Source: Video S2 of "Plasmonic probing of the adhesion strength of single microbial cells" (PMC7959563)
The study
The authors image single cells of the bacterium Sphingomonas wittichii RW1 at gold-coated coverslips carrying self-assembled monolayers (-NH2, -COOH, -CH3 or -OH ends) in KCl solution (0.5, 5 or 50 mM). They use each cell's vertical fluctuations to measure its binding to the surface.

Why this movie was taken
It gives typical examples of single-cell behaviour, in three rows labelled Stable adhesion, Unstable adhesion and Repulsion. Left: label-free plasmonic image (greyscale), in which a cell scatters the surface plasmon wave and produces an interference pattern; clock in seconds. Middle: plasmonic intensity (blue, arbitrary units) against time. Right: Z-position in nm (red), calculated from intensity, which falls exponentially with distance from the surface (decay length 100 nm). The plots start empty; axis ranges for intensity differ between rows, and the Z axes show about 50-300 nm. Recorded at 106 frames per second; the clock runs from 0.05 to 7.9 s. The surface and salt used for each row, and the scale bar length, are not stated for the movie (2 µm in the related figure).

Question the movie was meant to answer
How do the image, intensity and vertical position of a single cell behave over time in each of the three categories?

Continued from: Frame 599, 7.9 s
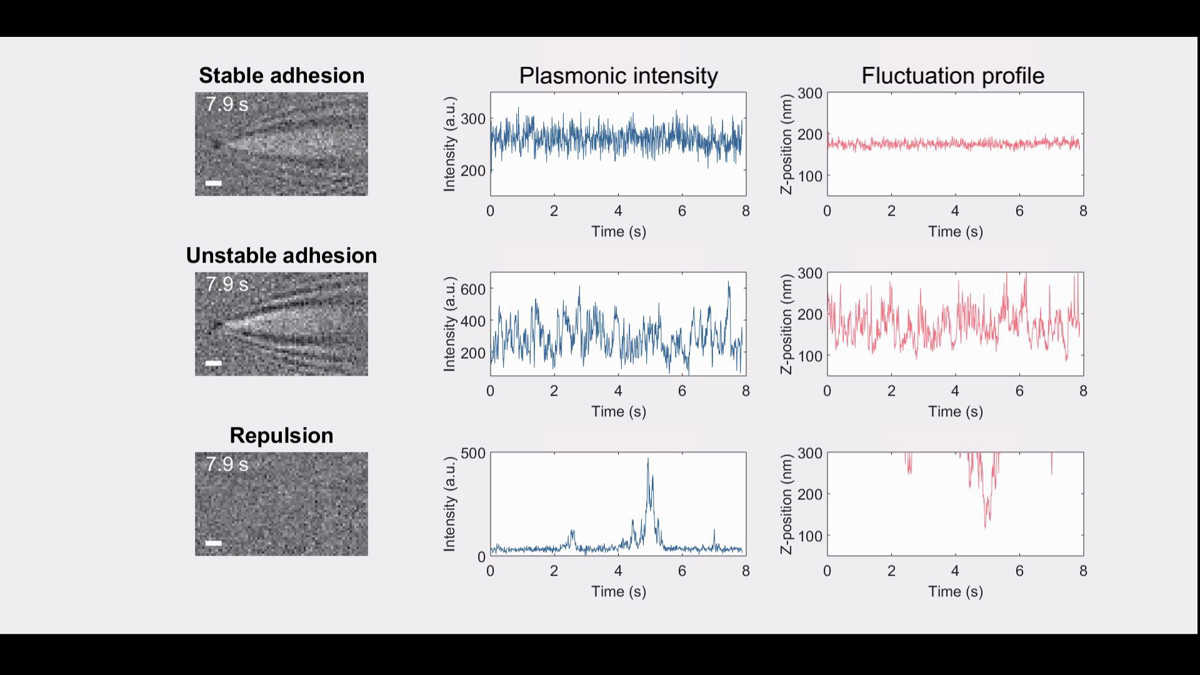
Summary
A bacterium near a surface is jostled by thermal motion, and its envelope's attractions, repulsions and polymer links determine how far it can move. Here plasmonic scattering reports the vertical part of that motion for three *Sphingomonas wittichii* examples. The stable cell stays near 175 nm for all 7.9 s, straying about 10-20 nm; a rise of about 4 nm and a sideways shift of about 0.1 µm after 6.5 s are small enough to be rocking or instrument drift. The unstable cell swings within tenths of a second, mostly between 100 and 280 nm. It dips to about 90 nm near 2.8 s, reaches at least 300 nm near 5.6, 6.2 and 7.8 s, and dips to about 85 nm near 7.5 s. Its pattern tip stays within about 0.1 µm, so it is probably held by slack tethers or a shallow energy well. In the repulsion row, a cell approaches to about 250 nm near 2.5 s, and a cell comes to about 115 nm just after 4.95 s but is almost gone by about 5.4 s. The spike near 7 s coincides with a faint fringe pattern and is probably a third, very brief visit. None becomes attachment.

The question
The movie clearly answers how the three examples behave, but only partly how the categories differ in general or why. Stable adhesion gives a persistent pattern, intensity near 260 and a nearly flat height trace (2.06 to 7.9 s). Unstable adhesion gives a pattern fixed in place but changing in contrast, intensity from below 100 to about 640, and height swings of about 200 nm (clearest at 6.45 and 7.9 s). Repulsion gives no lasting pattern from an approaching cell and intensity near 30, interrupted by transient approaches (pattern at 4.95 s, cell gone by 6.45 s). With one example each and unstated surface and salt, the movie cannot identify the forces or show that repulsion, rather than missing attraction, prevented capture.

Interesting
1. The stable cell is held at a calculated 175 nm, while the other cells come closer without being captured. Extended polymers might anchor it. However, all three rows fit roughly one intensity-height conversion, so cell size could bias absolute heights. The contrast is clear but its cause is uncertain. Calibrating each cell by independent interference microscopy, then trimming surface polymers with enzymes, would test this.

2. The unstable cell shows no progressive strengthening over eight seconds, despite repeated close dips. Its bonds may be few or unable to mature. In non-motile cocci on glass, larger thermal vibrations, measured sideways, go with weaker adhesion, and individual tethers are thought to detach and re-attach while the cell stays put (PMC5491521). I am confident for this window only. Minutes-long recordings could look for stiffening, and height distributions, corrected for noise, could distinguish a shallow well from a tether with a length limit.

3. The repulsion visits are loose sideways as well as vertically. The tips of the 2.5 s and 4.95 s visits lie some 2.5-3 µm apart (if the bar is 2 µm), and the main visit comes and goes in steps, with partial approaches at about 4.45 and 4.75 s, a double dip near 5 s, weaker returns near 5.25 and 5.35 s, and a sideways shift of about 0.5 µm as it leaves. Diffusion, swimming (RW1 expresses flagellar genes, PMC4911050) or a soft barrier could explain this; confidence in any one is low, and the visits may not be one cell. Comparing many approaches by live, non-motile and killed cells across salt concentrations would help separate these.

